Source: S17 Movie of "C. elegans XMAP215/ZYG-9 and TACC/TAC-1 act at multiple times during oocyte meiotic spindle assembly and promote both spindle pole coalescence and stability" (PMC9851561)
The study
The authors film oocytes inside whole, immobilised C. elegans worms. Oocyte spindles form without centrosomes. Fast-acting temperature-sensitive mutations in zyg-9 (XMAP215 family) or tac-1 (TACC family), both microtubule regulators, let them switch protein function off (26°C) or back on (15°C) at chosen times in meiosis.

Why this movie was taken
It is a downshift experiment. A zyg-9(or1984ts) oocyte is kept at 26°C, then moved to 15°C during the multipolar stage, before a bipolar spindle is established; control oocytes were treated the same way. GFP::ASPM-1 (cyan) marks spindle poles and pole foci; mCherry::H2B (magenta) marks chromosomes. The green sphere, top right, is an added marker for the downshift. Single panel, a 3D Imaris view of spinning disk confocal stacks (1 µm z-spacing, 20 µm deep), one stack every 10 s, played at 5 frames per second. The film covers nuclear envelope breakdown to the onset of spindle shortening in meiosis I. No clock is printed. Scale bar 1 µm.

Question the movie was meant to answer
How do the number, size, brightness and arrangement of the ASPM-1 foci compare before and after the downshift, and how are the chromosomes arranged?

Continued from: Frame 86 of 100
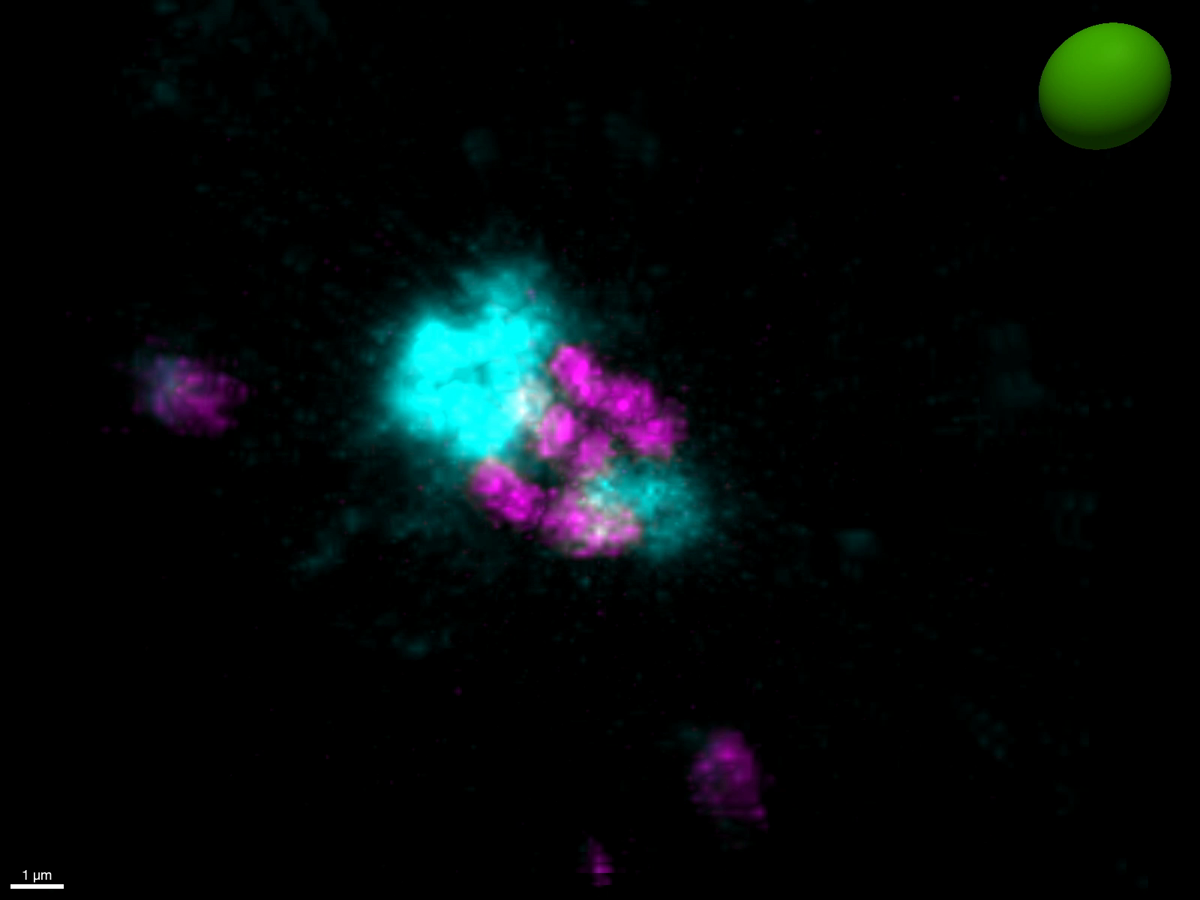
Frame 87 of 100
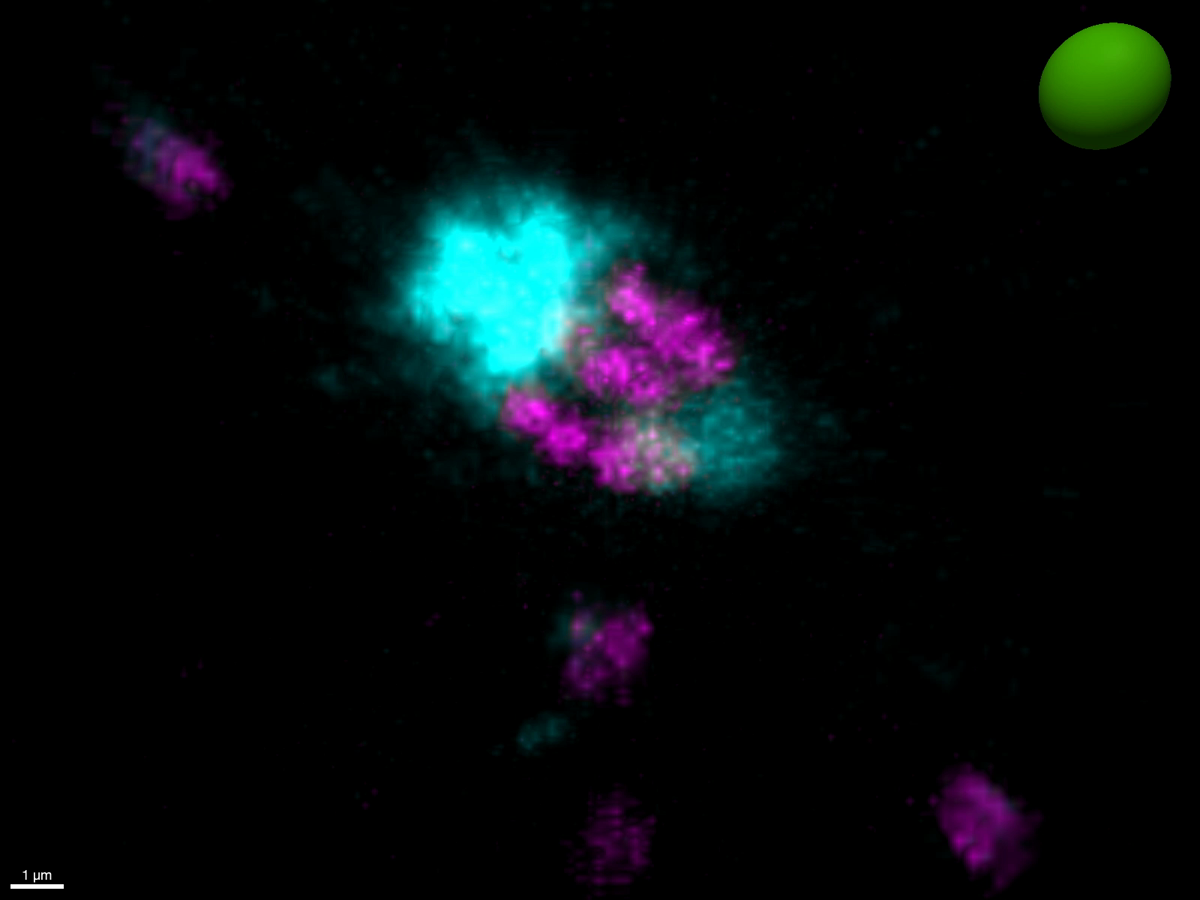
The oocyte keeps its lopsided two-ended spindle, and the dominant pole stays merged as one ASPM-1 mass, a little over 3 µm across, for a second interval. Its internal gap has closed, leaving a shallow notch on the outer side and a taper toward the bivalents. Minus-end clusters may be packing together, although saturation could still hide clefts. The opposing pole remains a dim haze about 2 µm wide, so the imbalance between poles persists despite ZYG-9's presumed return.

The poles now lie about 5 µm apart, up from about 4 µm, along nearly the same axis. With distant H2B bodies displaced by up to 4 µm, this probably reflects a turn toward side view, so the earlier narrowing was likely foreshortening.

The bivalent nearest the dominant pole on one side now shows two lobes about 1 µm apart along the axis, as the inner one does, adding support for biorientation. Both outer rows still hold bivalents end to end, so there is no single plate.

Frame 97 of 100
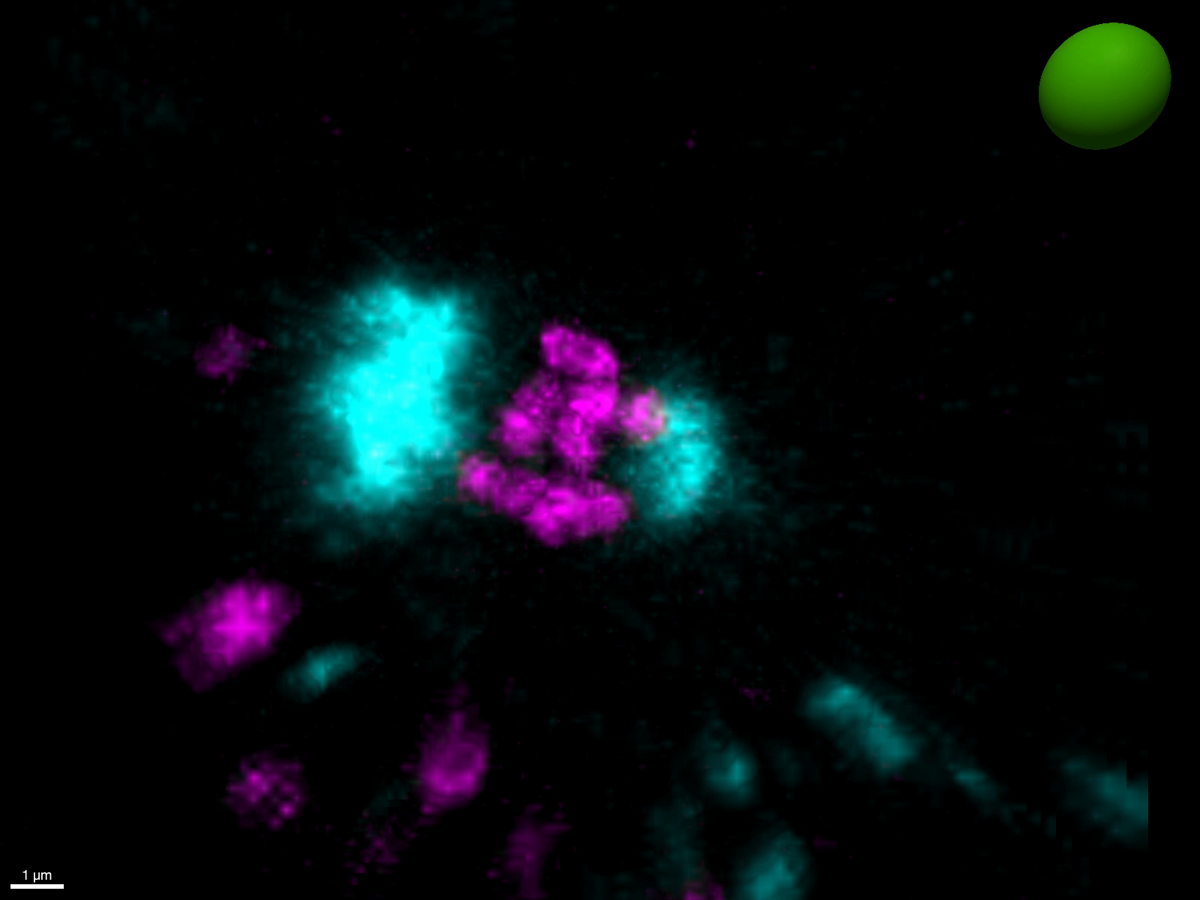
The oocyte has settled into a clearer but still lopsided bipolar spindle, with two broad ASPM-1 poles flanking the bivalents. Over about 100 s, the dominant pole opened into an arch hugging the chromosomes, loosened into patches, then regathered into a mass that became a bar about 4 µm wide across the axis. The weaker pole brightened from haze mainly between about 20 and 60 s into this interval, then stayed bright at its peak while narrowing into a crescent about 2.5 µm wide. This is the best sign yet that it gathers minus ends, and fits a slow partial rescue by returning ZYG-9, though tilt may contribute and the movie alone cannot show cause.

A gap has opened between most bivalents and the dominant pole, consistent with motors sorting minus ends outward. The poles lie a little over 5 µm apart, so shortening is not evident.

The bivalents span about 3.4 µm along the axis, only slightly less than 100 s ago. One chromosome body abuts the weaker pole and a row still runs lengthwise, so bipolarity has recovered further than alignment.

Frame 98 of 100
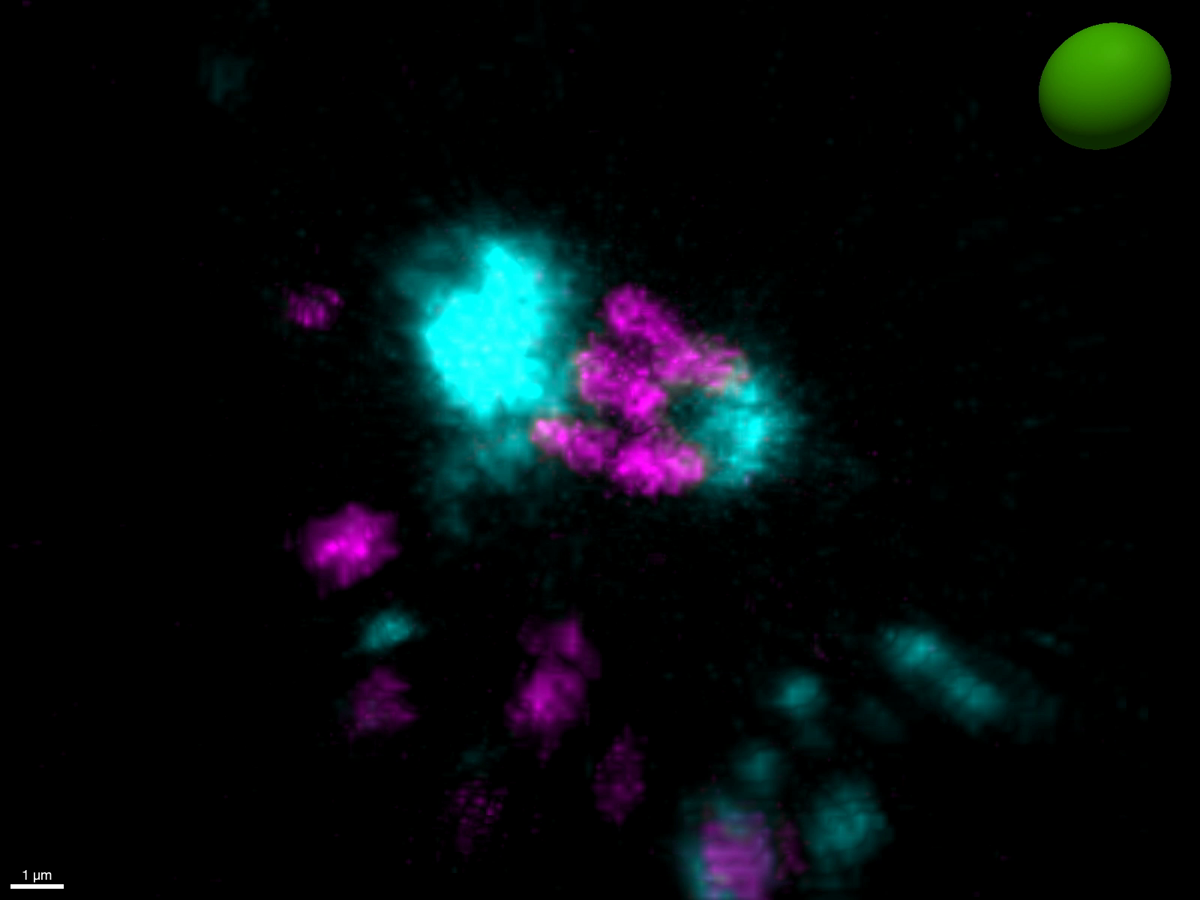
The oocyte holds its lopsided bipolar layout for another 10 s, and its dominant pole packs more tightly. The bright ASPM-1 bar, about 4 µm wide across the axis, is now a denser mass nearer 3.3 µm, with a dim tail left on one side. Motors may be drawing minus ends in from that side, but this pole has tightened and loosened before. The weaker pole remains a crescent around a dimmer interior, and its ASPM-1 reaches between two chromosome rows.

The poles lie nearer 4.8 than 5.3 µm apart. That could be the start of spindle shortening, but the spindle and distant H2B bodies shifted together by unequal amounts, so tilt explains it equally well.

The chromosome body abutting the weaker pole now looks continuous with a row running along the axis, so it was probably part of an aligned bivalent rather than a stray. The bivalents span a little over 3 µm along the axis and about as much across it, without a single plate.

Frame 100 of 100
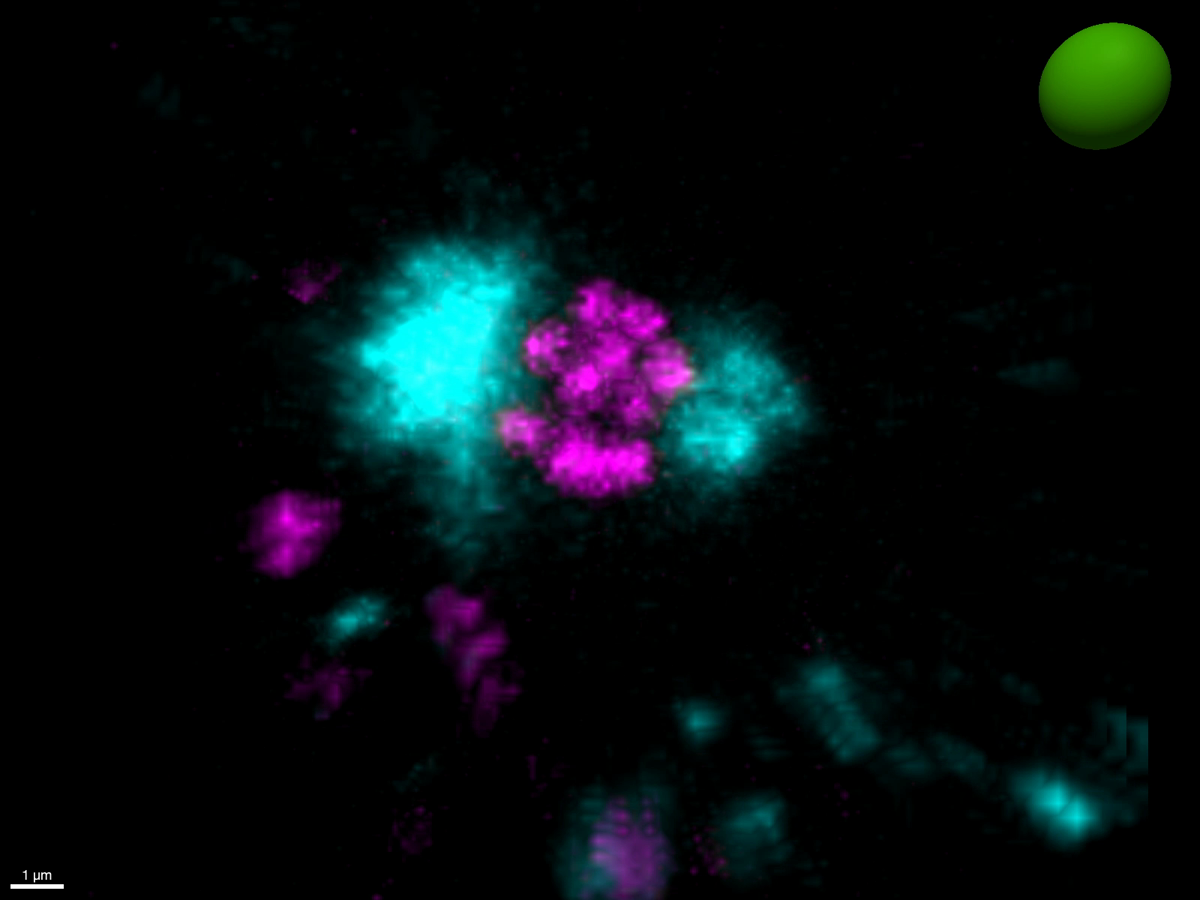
The oocyte ends the film with a bipolar but uneven spindle, its bivalents grouped between two ASPM-1 poles. Over 20 s, mostly in the last 10 s, ASPM-1 of the weaker pole withdrew from between the chromosome rows and became a rounded patch about 2.5 µm wide with one brighter spot. The bivalents closed that opening, but their span along the axis stayed at a little over 3 µm, and across it the group is, if anything, slightly wider at about 3.7 µm. They have filled in rather than flattened, and one lobe still protrudes toward the dominant pole. Because the axis swung by about 10°, tilt may explain part of this. The dominant pole loosened into a bright core with a frayed fringe.

The poles lie a little over 5 µm apart again, so the narrowing in the last note was not a visible start of shortening. Compared with the four compact foci at three sites before the downshift, this oocyte reached two larger, poorly focused poles without a clear single plate. That fits partial rescue by returning ZYG-9, though one oocyte cannot show cause.

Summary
The oocyte builds its meiosis I spindle without centrosomes: motors are thought to gather microtubule minus ends, marked by ASPM-1, into foci that coalesce into poles around the six bivalents. Times run from the first frame, at 10 s per frame. At 0 s ASPM-1 was only faint specks. It outlined a cage-like shell by about 80 s, scattered sites by 140 s, and by 270 s four compact foci at three sites, one a pair that repeatedly touched and separated. The downshift marker appeared at 280 s. By 400 s the strongest poles had loosened, and by 530 s two broad, opposed regions were emerging. From about 660 to 680 s one ASPM-1 mass dominated, perhaps partly because the spindle was seen end-on. A lopsided two-ended layout returned by 770 s. The dominant pole then split and merged repeatedly, while the weaker one brightened between about 880 and 920 s. At 990 s the bivalents lay between two broad, unequal poles a little over 5 µm apart. Rotation repeatedly limited the view, and spindle shortening was not evident.

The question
Partly answered. Before the downshift, ASPM-1 formed four compact, saturated foci at three sites (frame 28), with bivalents spread over about 6 µm and no plate. After it, foci loosened and dimmed, and stray ones seemed to merge (frames 41 and 54). Two pole regions emerged, larger and less compact than the earlier foci (frames 78 to 100). The dominant one reached saturation again; the weaker one stayed dimmer at its peak. The dominant pole held several foci in frames 84 and 85. The bivalents ended between the poles, spanning a little over 3 µm along the axis, little changed since frame 78, without a clear single plate. The companion downshifted control had two poles within about 120 s of its marker; its bivalents later spanned about 2.4 to 3.3 µm along the axis, also without a tight plate in projection. It was cooled earlier in its film. A companion zyg-9 oocyte shifted up to 26°C kept three separate compact poles to its end. This fits slow, partial rescue, but single tilting oocytes cannot show cause.

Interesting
1. The poles stayed unequal from frame 78 onward, roughly threefold or more by summed ASPM-1 in most frames measured. An early cluster may have captured most minus ends, or one pole may lie deeper in the worm. The control's poles also differed at times, by up to nearly fourfold, but became near-equal late, so imbalance alone is not a mutant sign. Integrating ASPM-1 per pole in 3D, in many oocytes and with depth correction, would separate these.

2. Some bivalents appeared to point along the axis before a plate formed (frames 81 to 87). Lateral microtubule contacts form during prometaphase in these oocytes (PMC4481507), so orientation may not require congression or focused poles. I am moderately sure of the orientation, but tilt complicates it. Tracking bivalent axes in 3D, with a kinetochore or midbivalent marker, would test this.

3. Distant H2B bodies, absent in frame 1, first appear in frames 30 and 31, just before the spindle was nearly lost from view in frame 32. The oocyte may have ovulated among sperm or somatic nuclei, adding movement around the downshift. Similar bodies appear in the control and tac-1 films, so they are probably ordinary surroundings rather than a mutant effect. This is a guess; simultaneous brightfield imaging and sperm or spermatheca markers would test it.

